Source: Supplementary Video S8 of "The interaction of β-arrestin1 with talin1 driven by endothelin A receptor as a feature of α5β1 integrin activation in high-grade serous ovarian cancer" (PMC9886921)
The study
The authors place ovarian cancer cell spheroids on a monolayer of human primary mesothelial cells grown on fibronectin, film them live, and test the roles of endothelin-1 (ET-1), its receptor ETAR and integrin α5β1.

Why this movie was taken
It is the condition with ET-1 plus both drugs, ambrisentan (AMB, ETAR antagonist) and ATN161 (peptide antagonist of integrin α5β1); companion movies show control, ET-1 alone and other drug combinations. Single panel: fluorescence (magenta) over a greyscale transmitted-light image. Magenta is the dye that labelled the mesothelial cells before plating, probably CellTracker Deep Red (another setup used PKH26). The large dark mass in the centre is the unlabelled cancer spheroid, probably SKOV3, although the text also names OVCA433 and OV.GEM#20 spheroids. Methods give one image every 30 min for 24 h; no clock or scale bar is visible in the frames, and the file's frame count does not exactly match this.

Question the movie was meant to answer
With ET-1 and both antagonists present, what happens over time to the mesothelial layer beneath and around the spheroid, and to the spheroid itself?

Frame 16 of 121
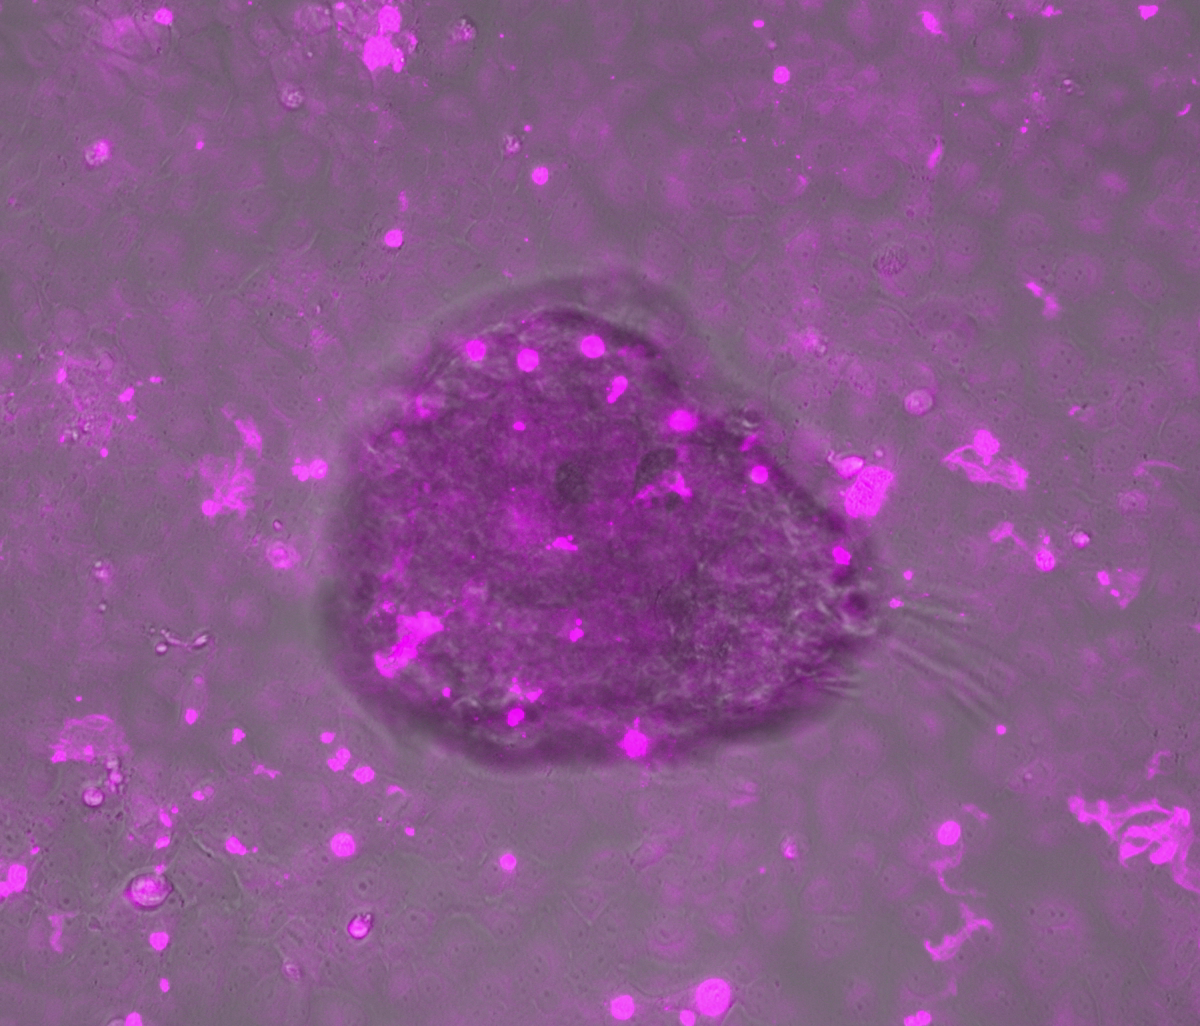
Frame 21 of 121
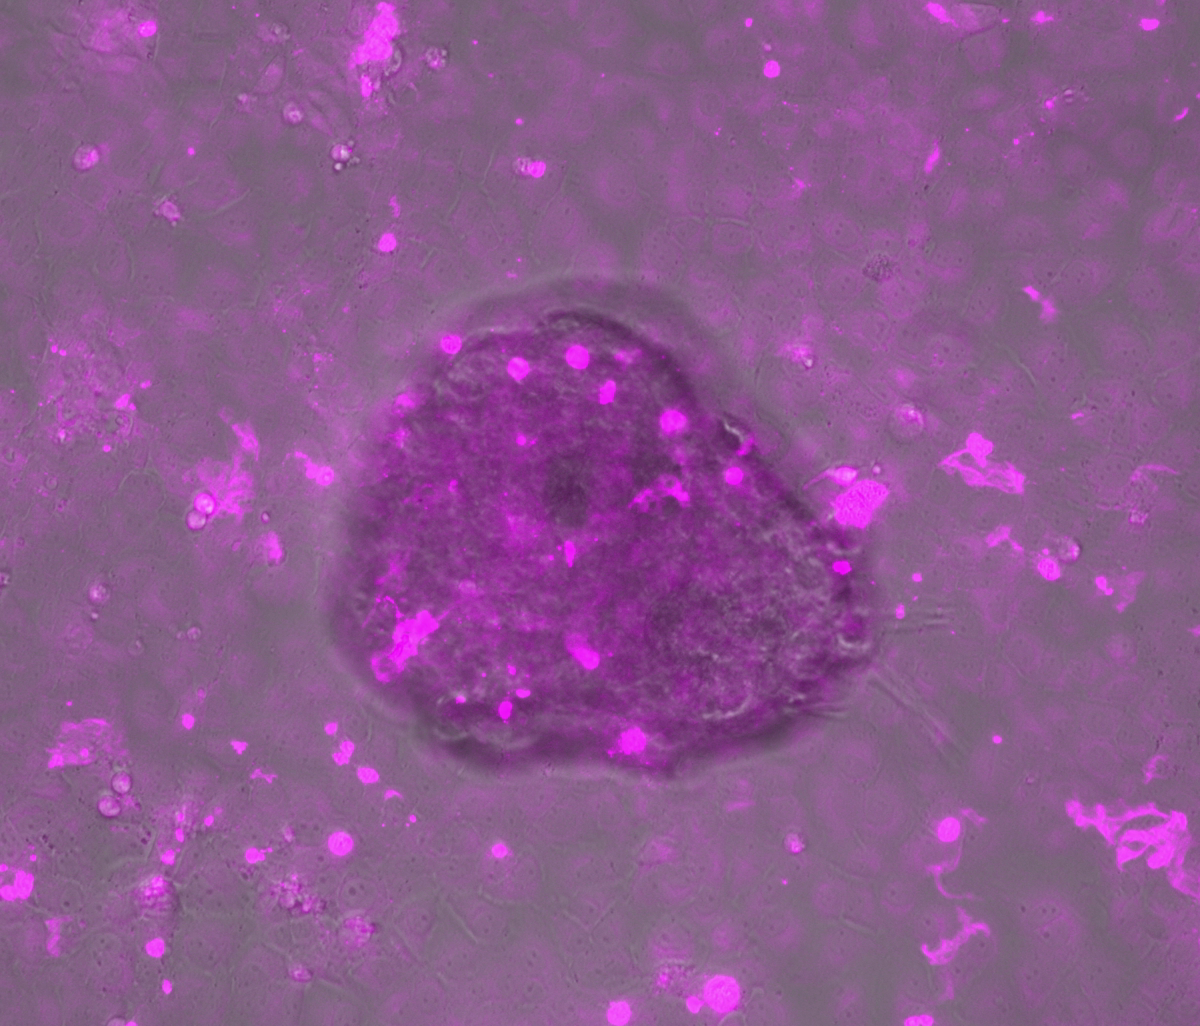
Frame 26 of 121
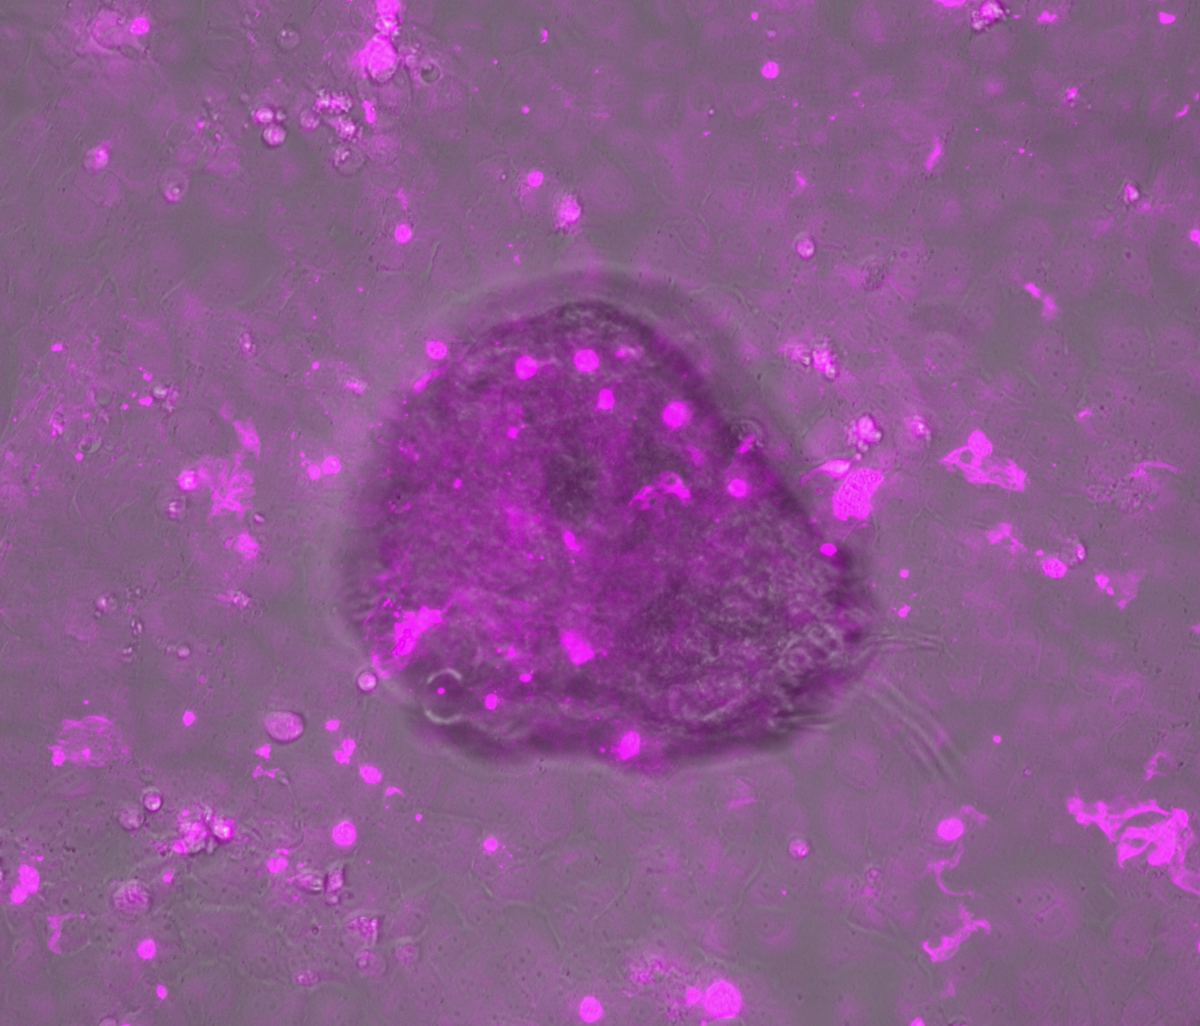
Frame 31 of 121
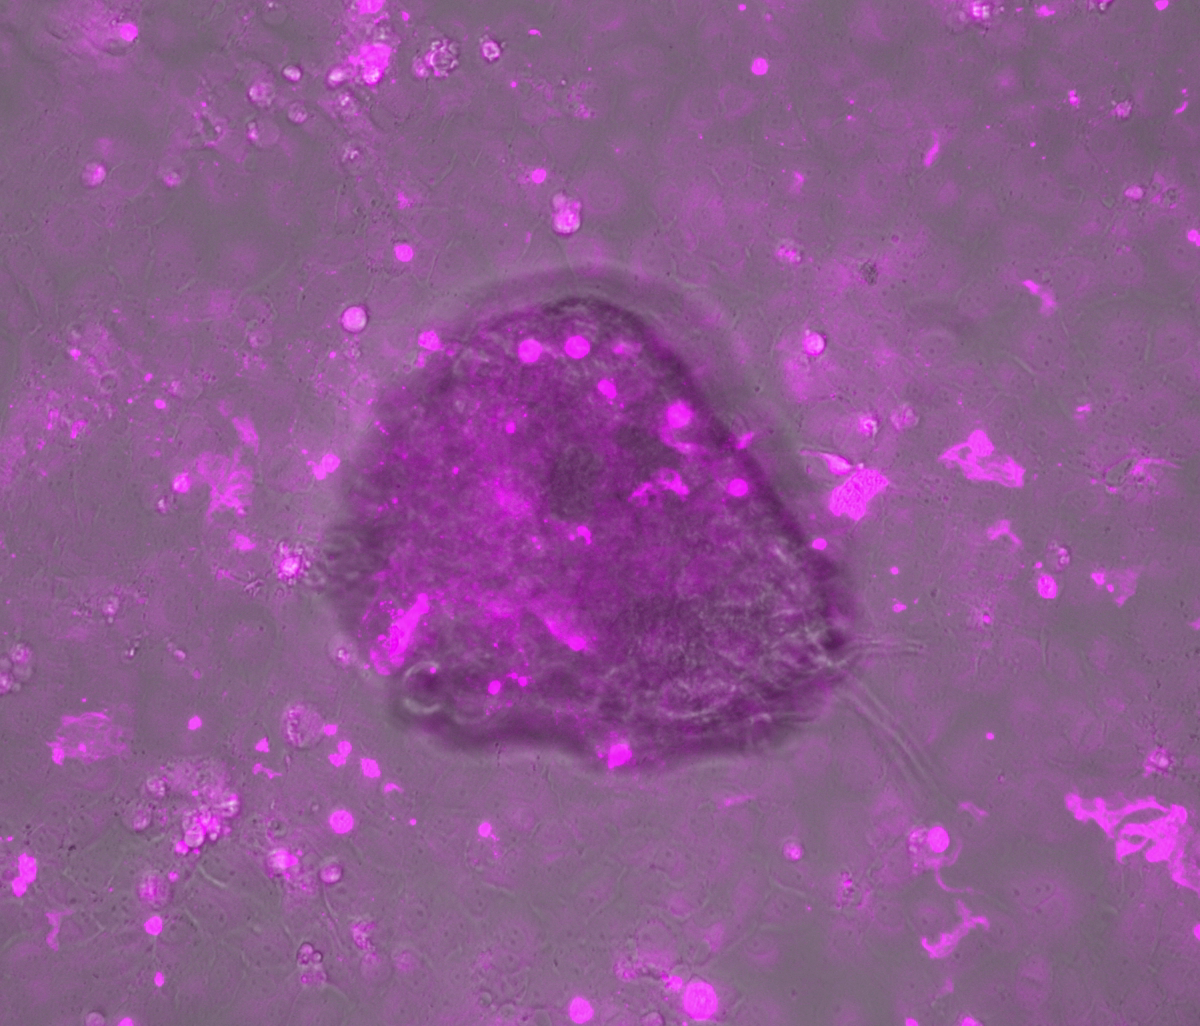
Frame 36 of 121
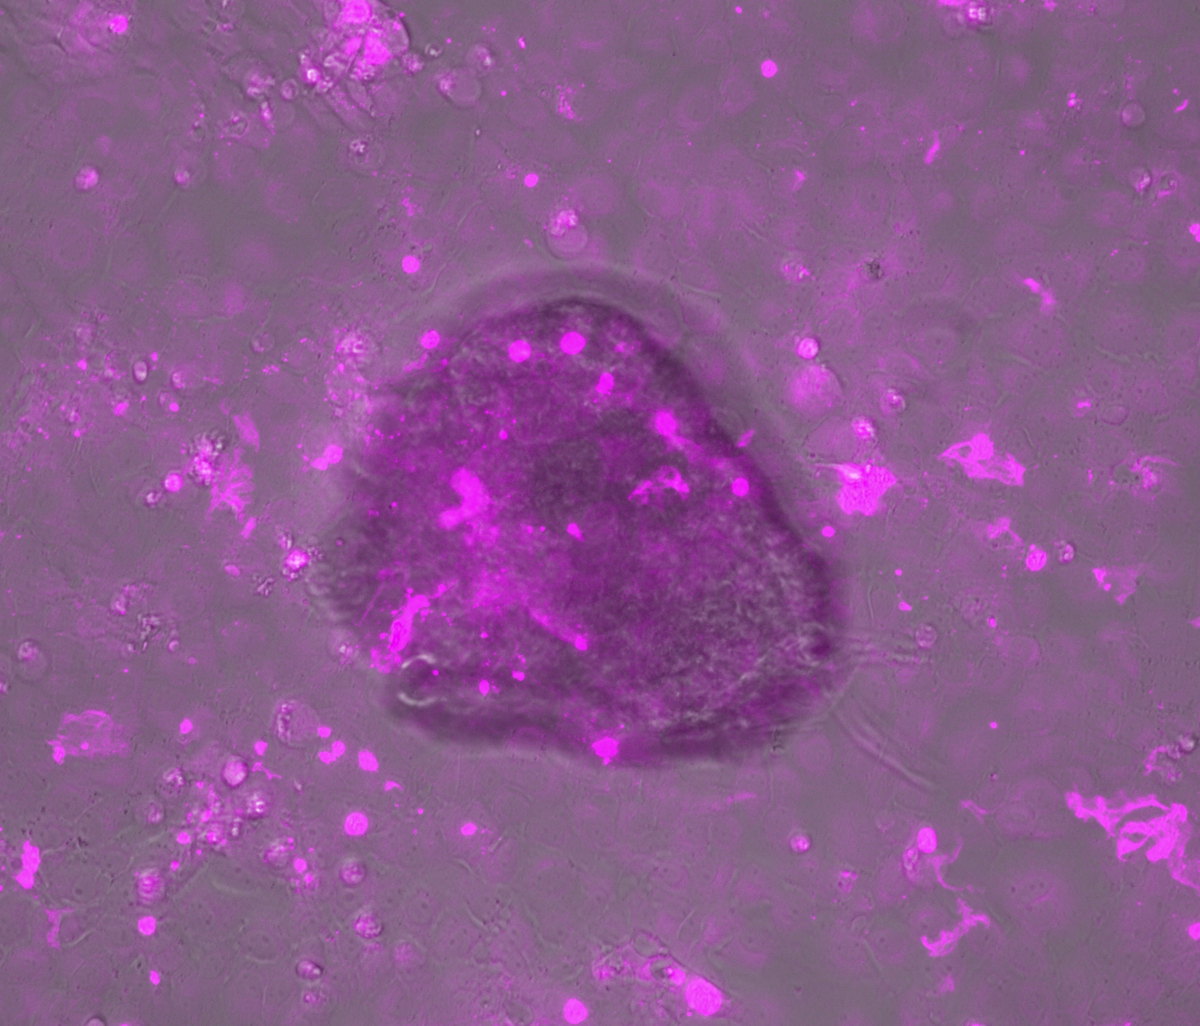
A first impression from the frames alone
A dye-poor area opens beneath the spheroid, stalls, then disappears while label is reorganised on only one side. Seen: a dye-poor patch appears near frame 16, widens to about frames 46-61, then loses contrast and is no longer distinct by the end. Label brightens toward the lower far flank while the patch grows, but does not form an even ring around it. Established: in clearance assays, openings under spheroids normally widen as integrin-based traction displaces mesothelial cells. Inference: residual traction may open a small gap that cannot be sustained, so the sheet heals back. An aborted clearance would differ from clearance that never starts, and would suggest that the antagonists limit maintenance or expansion more than initiation. A pocket of unlabelled cells later crossed by labelled ones inside the mass would look the same.

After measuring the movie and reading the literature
Small mesothelial gap opens, spreads, then fades
In one movie with both drugs present, an ovarian cancer spheroid still opened a small hole in the cell layer beneath it; the hole later faded and was partly covered from one side while another gap opened beside it, so whether the layer healed cannot be told.

Whether the layer healed cannot be decided here: that needs a view of the basal plane, and these are flat epifluorescence images. An automatic count of mesothelial cells in the hole also failed its own control. Everything below concerns one hole under one spheroid.

The opening is real. No hole is present at frames 1-11; a sharp void appears at frame 16 left of the arch-shaped cell and grows to 4-5% of the initial spheroid area by frames 51-61, losing all cell-scale texture. Debris stays sharp, so defocus is not the reason. Label piles up on one side only: bright pixels in the lower-left sector rise from 6% to 47% by frame 41.

The later disappearance has two parts. Along the upper-left, the edge stays put from frame 46 to 116 while its step weakens from 29 to 13; along the bottom, a strong bright edge moves in by about 57 pixels between frames 81 and 111. The second part favours re-covering, by living sheet or by labelled debris, and I cannot say which. Texture inside the hole also returns, matching the outside by frame 121. Meanwhile a second gap opens right of and above the arch, which the first reader missed.

The control movie warns against reading fading as healing. Its one main gap looks open to the end, yet all five interior patches brighten while the outside dims, its edge step falls from 17.8 to 11.7, and a threshold area shrinks from 18,959 to 7,883 pixels. But its darkest core does not brighten, and its patches rise less than this hole. Under ET-1 alone the cleared footprint ends as a smooth glow; with the ROCK inhibitor and ET-1 a late gap shows no fading.

I favour weak clearance followed by contrast loss and partial covering (0.55) over re-sealing (0.27). The cause of the glow is untested. That the drugs limit expansion more than initiation is also untested: a gap did start with both drugs in 1 of 1 S8 spheroid, S7 gave only a dot, and the control gap predates the first frame.

Fig. 6C shows this spheroid at 24 h with three small gaps outlined, one being the later gap; the original hole is not outlined. The time course was not found in the text, Supplementary Figs 5 and 7, or the data file. The nearest other paper uses the same 24 h readout. The modest lesson is that an endpoint score can miss an earlier gap.

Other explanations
1. True re-sealing, wholly or from the lower side, about 0.27 (raised after). For: lower edge advances with a strong step; texture returns; the authors' 24 h outlines omit the original hole. Against: upper-left edge does not advance; no mesothelial cell bodies recognised by eye in the left hole (automatic count uninformative); a second gap opens nearby; the control gap also fades while looking open.
2. Labelled debris or detached cells lying above an open gap, as the sole cause, about 0.13. For: bright specks gather over the gap from frame 71 and the bright lower-left mass is what moves in. Against: much of the rise is smooth.
3. Pocket of unlabelled cancer cells inside the mass, not a hole in the sheet, about 0.05. For: plane not shown. Against: mesothelial cell bodies border the void in the same focus; the authors score such areas as holes.
4. Drift, display scaling or defocus alone: rejected for the opening. Overall label dimming outside (46 to 37) does contribute to the fading.

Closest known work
Nearest: PMC9886921 (source; opened in passages and figures): same spheroid, 24 h gaps outlined and scored small. Left as new: only the time course (early gap, its fading, shift to a neighbouring gap), in one movie.
PMC10804625 (opened in passages): SKOV3/OVCAR3 spheroids on MeT5A cells, 24 h time-lapse, non-fluorescent area over spheroid area, reduced by MS-275; same assay, different drug, no transient gap in passages read.
PMC12110144 (opened in passages): clearance ratio from 0 and 24 h images; endpoint only.
PMC8337086 (opened in passages): topological defects alter mesothelial density and clearance; no closure in passages read.
PMC5117850, PMC4253424 (opened in passages): SUSD2, and p70S6K/P-cadherin/beta1 integrin; no gap dynamics in passages read.
PMC2597737 (not opened; title and opening from search only): stromal-cell trogocytosis by ovarian tumours, a lead for dye uptake.
The paper introducing the myosin-force clearance assay was not retrieved.

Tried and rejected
Texture-threshold smooth fraction: texture outside also fell, so not specific. Threshold gap area as proof of closure: also shrank the control gap that looks open. Darkest-point search in the control: wandered out of the gap. Ring-cell counting: failed its positive control, 2-3 'cells' in the open control hole at frames 126-231, so its 0-2 in the S8 hole says nothing. Ray-edge radii in the control jump between edges (28-79 px), so only the step sizes and patches were used. Lower-right dark area: already there at frame 1, not counted as new. S6: too block-compressed. My first draft called the control edge crisp and the S8 closure mostly disproved; a check did not support either, and both were withdrawn.

